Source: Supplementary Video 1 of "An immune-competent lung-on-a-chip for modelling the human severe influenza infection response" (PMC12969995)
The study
The authors build a human small-airway lung-on-a-chip. An airway epithelium lies over a gel-filled central channel where human umbilical vein endothelial cells and lung fibroblasts form a 3D microvascular network, with tissue-resident immune cells. Ports separate this central channel from side media channels. The chip is used to study severe H1N1 influenza.

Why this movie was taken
It is part of the basic description of the immune-competent chip. Human peripheral blood mononuclear cells (PBMCs) are added to the media channels around culture day 9. The movie is a single greyscale transmitted-light-type view near a port; no fluorescent colour is visible. The channels are not labelled in the frames, and infection status is not stated. The red clock runs from 23:20:42.345 to 23:21:04.526, about 22 s over 224 frames (about 0.1 s per frame). Scale arrows: X 240 µm, Y 150 µm.

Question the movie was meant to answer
What do the added PBMCs do near the port between the media channel and the central channel, and where, if anywhere, do they move?

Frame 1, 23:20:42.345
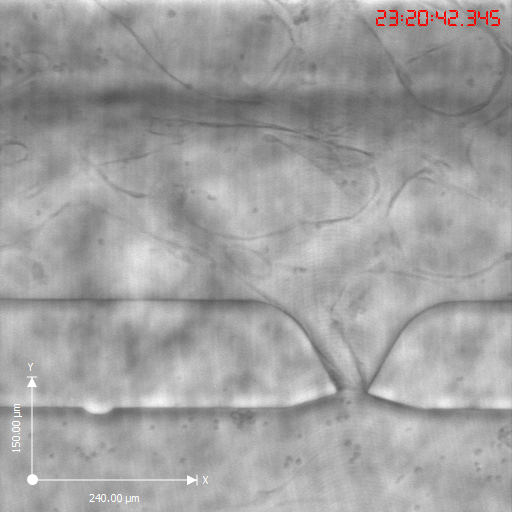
The endothelial cells in this chip have probably built hollow vessels that reach the port, giving immune cells a route from the medium into the tissue. I take the upper compartment as the central channel, where long curved outlines look like endothelial walls. Some of these outlines close into rounded patches; one frame cannot tell whether the lumens lie inside those patches or between them, with gel inside. Fibroblasts should share this gel, but I cannot tell them apart here. The lower compartment is probably the media channel: it holds scattered round bodies roughly 10 µm across, the size expected of PBMCs (mainly lymphocytes and monocytes), some single and some clumped near the wall. Contrast comes only from refraction and absorption, so cell types are not identified.

Between two solid walls, the port narrows to about 40 µm at the media side, several cell widths. Fine lines run from its mouth into the gel, probably endothelial walls meeting the opening, though one frame cannot prove an open lumen.

The experiment asks whether added PBMCs pass through and perfuse the network. Crawling leukocytes typically cover only a few micrometres in 22 s, so longer travel would mean fluid is carrying them. At this moment about four PBMC-like cells lie at or just below the mouth, and others farther out. Round bodies also lie in the central channel, but movement, and so their place inside or outside a vessel, cannot yet be judged.

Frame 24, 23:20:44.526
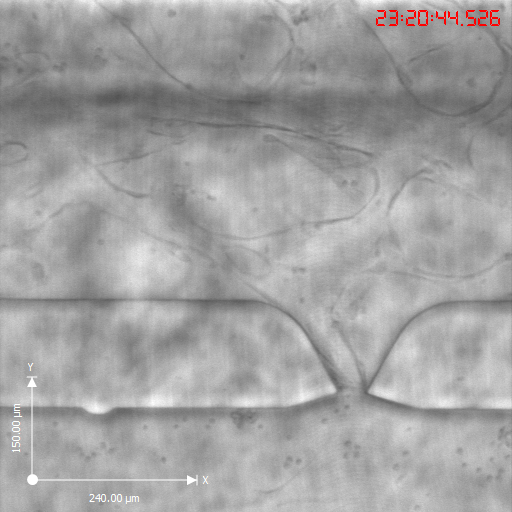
Fluid is carrying a PBMC-like cell through the port and into an open lumen. The cell nearest the throat creeps inward, crosses at about 23:20:43.7, and then speeds up sharply: it covers roughly 145 µm in the next 0.9 s (about 150 µm/s), running along the flank of the port into the central channel. It can be followed in nearly every image, one step after another, so the passage and its direction are seen rather than inferred. Such speed is far beyond crawling, and the sudden acceleration is what a narrow opening does to a steady stream. It also shows that nothing, neither gel nor a closed endothelial sheet, blocks this route.

Other cells at the mouth shift inward by about 5–20 µm and appear to be next in line. Farther along the central channel, three more round cells sweep through curved paths near its far side at over 100 µm/s, so vessels beyond the port also carry flow.

Many PBMC-like cells, including the clump along the wall and three cells below the port, hold their places and have probably settled or stuck. The endothelial outlines stay fixed. A pressure difference between the channels could drive this flow, but the frames do not measure it.

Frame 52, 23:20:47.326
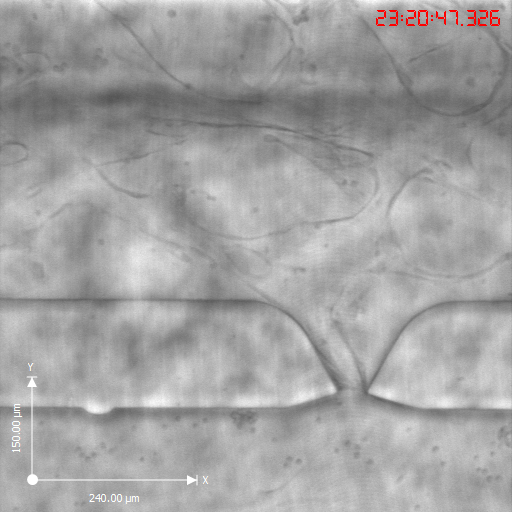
Medium is draining through the port into a perfused vessel and taking PBMC-like cells with it. The first entrant rounds a bend and squeezes between two rounded outlines, where it jumps about 80 µm in 0.1 s. It then runs on to leave the far side of the view at 23:20:46.7, having covered about 600 µm in 3.0 s (roughly 200 µm/s). A second cell crosses the throat at about 45.7 and a third at about 46.9, and both follow the same curve. The shared path marks the lumen: it lies between the rounded outlines, which are therefore probably islands of gel and stroma. The surge at the neck, roughly 15–25 µm wide, fits the same flow squeezed through a smaller cross-section.

The small group at the mouth shrinks because three of its cells have gone in; one remains at the downstream lip. Upstream, free cells in the media channel drift portward at about 10–20 µm/s, so they speed up more than tenfold on entry. Another cell sweeps through a farther vessel.

The wall clump and three cells below the port hold, probably by adhesion or settling. A pair of round cells inside one island also stays put, as cells in gel rather than lumen would.

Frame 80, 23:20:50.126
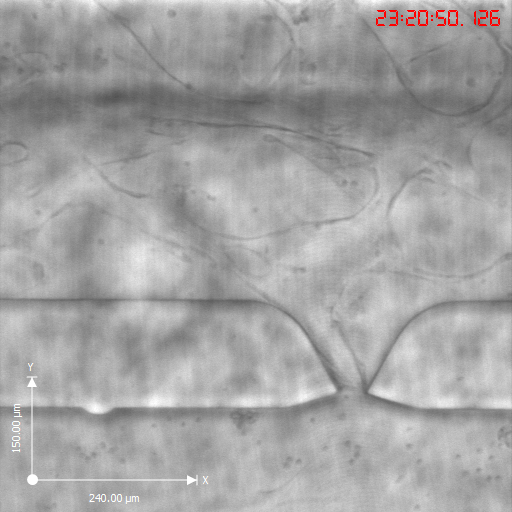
The vessel finishes carrying its second and third PBMC-like cells across the view, while no new cell crosses the throat. Both run the same curve, speed up at the neck between the gel islands, and leave at 23:20:48.7 and 49.9, each about 3.0 s after passing the port. Such matching transit times point to steady perfusion.

The gap in entry reflects spacing between cells, not stopped flow. In the media channel the next cells keep coming: one upstream cell bends out of the channel stream toward the mouth, covering roughly 50 µm (about 17 µm/s), and the cell left at the downstream lip creeps inward by about 15 µm. A cell farther from the wall travels about 35 µm (13 µm/s) mainly along the channel, edging only slightly nearer the wall. Cells beyond the port keep drifting away from it, slowly near the wall where drag is greatest. So the stream divides: part turns into the port and part continues past.

One passing cell slows as it meets the cells held below the port and comes almost to rest beside them, perhaps caught by contact. The wall clump and the cells inside the gel islands do not move.

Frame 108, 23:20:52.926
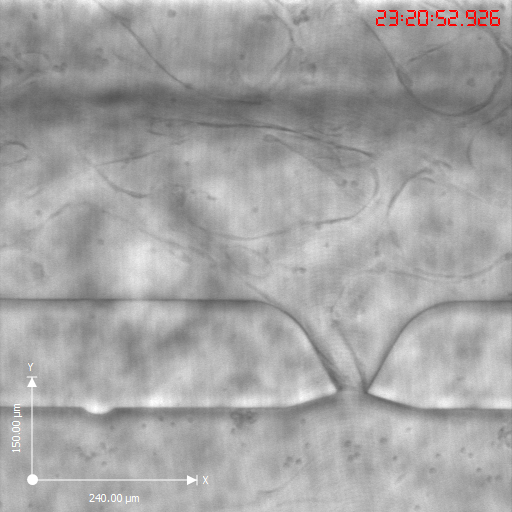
The port takes in a fourth and then a fifth PBMC-like cell. The cell that waited at the downstream lip crosses the throat at about 23:20:51.4, and by the end it is slowing through the bend before the neck. The upstream cell that had turned toward the mouth reaches the throat about 1.5 s later and has just entered. One came from the downstream lip and the other from upstream, so the opening draws on fluid from both sides, even though the channel stream runs one way.

Inside the lumen the two cells do not keep the same pace. The fourth lags in the bend at roughly 50–100 µm/s, probably because it lies nearer the wall or on the slow side of the curve. Deeper in the central channel another cell enters from a different vessel at about 240 µm/s, so perfusion extends beyond the branch fed by this port.

In the media channel, the cell farther from the wall keeps its pace (about 13 µm/s) and edges toward the wall as it nears the port. Downstream cells drift on more slowly, about 10–20 µm. The cell that stopped beside the held group barely moves, and the wall clump holds, as settled or adherent cells would.

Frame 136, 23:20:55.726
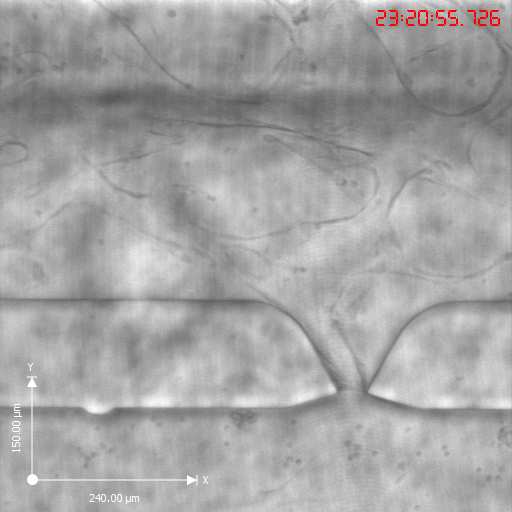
The vessel carries the fourth and fifth PBMC-like cells across the view, and the network shows that separate streams meet. The fourth leaves at about 23:20:54.3. The fifth, running faster (about 2.3 s for the same route), nearly catches it and leaves at about 55.2. Speed differs between cells sharing one lumen, probably because cells nearer mid-stream travel faster than those near the wall.

The cell that entered from another vessel also reappears, after crossing a dark band where it is hard to see, and runs toward the same exit beside the fourth cell. If this link is right, two vessels converge there. Another cell loops through a vessel farther along the central channel.

No new cell crosses the throat, but supply continues. One free cell leaves the channel stream and closes on the mouth, covering about 40 µm. Several upstream cells advance by 25–40 µm, and the cell followed from farther out covers about 30 µm and reaches the edge of the held group. Near-wall cells downstream move only 10–15 µm. The wall clump and the three held cells resist this flow, probably adherent or settled, and the cell that stopped beside them stays there.

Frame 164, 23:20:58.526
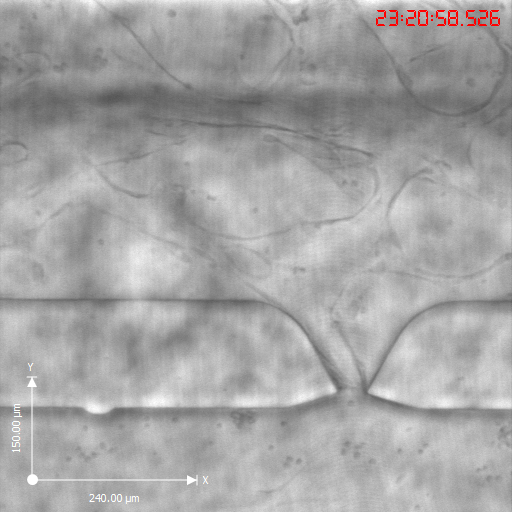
Medium is drawing the next PBMC-like cell out of the channel stream and into the port's mouth. A free cell that drifted in from upstream turns almost straight toward the opening, covers roughly 35 µm in 2.8 s, and ends about two cell widths short of the throat. This is too fast for crawling and cuts across the main drift, so it fits the inflow that carried five cells in before, rather than chemotaxis.

No cell crosses the throat in this interval and none travels the vessel leading from it. Flow has not stopped, because deeper in the central channel two cells sweep through other vessels at over 100 µm/s. The port simply has no cell ready to deliver, so entry comes in bursts set by how cells are spaced in the medium.

The channel stream continues: upstream free cells advance about 25–40 µm, and cells near the wall downstream about 10–15 µm. The cell that had rested beside the held group for several seconds starts to drift away, so that hold was brief and weak. The wall clump and the three cells below the port stay, as settled or adherent cells would.

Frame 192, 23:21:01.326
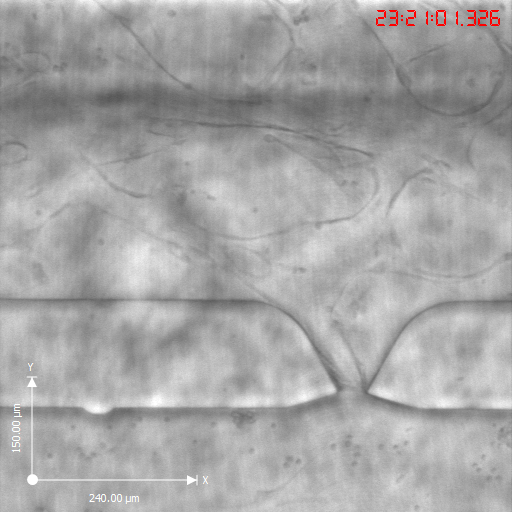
Medium carries a sixth PBMC-like cell through the port and along the lumen. The cell waiting at the mouth crosses the throat at about 23:20:59.4 and jumps from about 10 to roughly 200 µm/s. It then follows the same curve as the five before it, shoots through the neck between the gel islands at several hundred µm/s, and by the end is nearing the far side of the view. The whole passage can be followed step by step, and the cell never stops on the wall. No rolling or capture is seen along this stretch; in a vessel, leukocytes that engage adhesion molecules would slow sharply.

This cell moves faster than the first (about 265 against 200 µm/s on average), and its path lies a little farther from the outer wall of the bend, so it probably rides nearer mid-stream. A cell from another vessel also runs out toward the same exit, again supporting a junction there.

The main channel stream continues past the port, with free cells moving about 15–40 µm and those near the wall about 10–15 µm. Two or three cells have now gathered loosely around the held group below the port, while the wall clump does not move.

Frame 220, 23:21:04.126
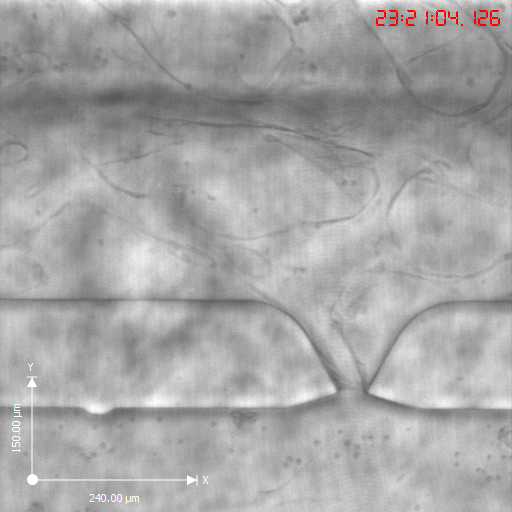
The vessel delivers its sixth PBMC-like cell out of view at about 23:21:01.7, and no further cell crosses the throat. Perfusion has not failed: another cell loops through a vessel farther along the central channel between about 02.3 and 03.3, and the next candidates are already converging on the port. Four loose cells on the upstream side and around the held group drift by roughly 15–40 µm in 2.8 s, and those upstream also move nearer the wall, bending toward the opening. Others that started farther out have passed and continue along the channel. Whether a cell enters therefore seems to depend on which part of the stream it rides in, not on any choice by the cell.

Downstream cells move the same way, slowly near the wall and faster away from it. The wall clump and the three cells below the port stay put, probably settled or adherent.

The round bodies that remain near the endothelial outlines do not move while cells race through the lumens beside them. They are probably resident cells in the gel, or cells firmly stuck, and not part of the stream.

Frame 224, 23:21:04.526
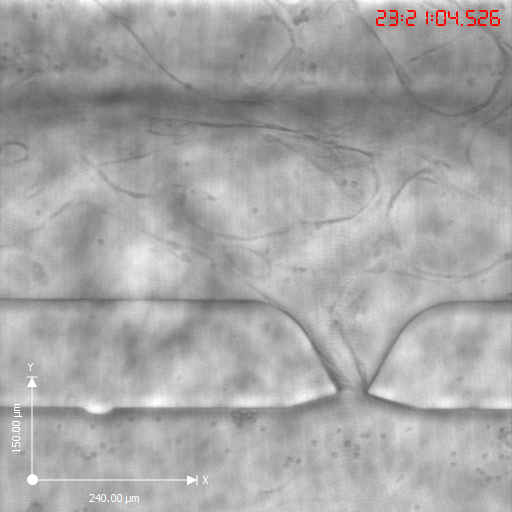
Little changes in these last 0.4 s. Medium still carries free PBMC-like cells slowly along the media channel: loose cells just upstream of the port shift by about 5–6 µm toward it, and one beyond the mouth by about 4 µm away from it. That is close to the smallest movement I can resolve, but it matches the direction and speed of the earlier drift. The cells held below the port and the wall clump stay still, as settled or adherent cells would.

No cell approaches or crosses the throat, and none is visible moving in the vessels. At the recent drift speed the nearest cells are still several seconds from the throat, so an empty port is expected for now. It matches the gaps between the earlier entries and does not mean that flow through the network has stopped.

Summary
The endothelial network in the central channel is open to the medium and perfused. Free PBMC-like cells drift along the media channel at roughly 5–20 µm/s. Those near the wall upstream of the port bend toward its mouth, pass through the throat of about 40 µm, and speed up to 150 µm/s or more. Six cells crossed in 22 s, at about 23:20:43.7, 45.7, 46.9, 51.4, 52.9 and 59.4. All six ran the same curve, shot through a narrow neck, and left the far side of the view after about 600 µm, in 2.3–3.1 s (roughly 200–265 µm/s). Their paths show that the lumen lies between the rounded outlines, which are therefore probably islands of gel and stroma.

Other cells swept through further vessels, some toward the same exit. The wall clump and three cells below the port held throughout. No cell stopped on the wall of the vessel fed by the port.

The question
Answered for movement, not for cell identity. PBMC-like cells flow from the media channel through the port into the vessel lumen and onward through the network (first entry 23:20:43.7 to 46.7; sixth 23:20:59.4 to 23:21:01.7). No cell was seen to come back out. The speed, shared path and one-way travel show passive carriage by fluid, not crawling. Entry is spaced unevenly, with gaps of about 1 to 6.5 s between crossings. What drives the flow is not shown; a static pressure difference has been used to perfuse self-organised capillaries [PMC7592787]. Adhesion to vessel walls or exit into the gel is not seen, and 22 s is too short to judge either. No label confirms the cells as PBMCs.

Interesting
1. The stream divides at the port. Two cells starting about 60–70 µm from the wall upstream were drawn in, while two starting about 85–90 µm out passed by. Position in the stream may therefore set which cells reach the tissue. Confidence is moderate, from few cells. Tracer beads at several heights and controlled pressures would map the dividing line and measure how much flow each port takes.

2. No cell rolled or stuck in the vessel fed by the port, though some cells in the media channel were held. The speed may be too high for capture, or the endothelium may not be activated; infection status is unknown. In a vascularised tumour model, PBMCs were seen adhering and leaving vessels shortly after perfusion [PMC13088334]. Repeating this in infected chips at matched flow, staining ICAM-1 and blocking it or LFA-1, would separate flow from activation.

3. Round cells, including a pair, stay fixed inside the islands while others race past. They are probably cells in the gel, such as resident immune cells or fibroblasts, but could be earlier arrivals that left the vessels. Their stillness is clear, their identity unknown. Labelling PBMCs before addition and confocal imaging with VE-cadherin would tell these apart.

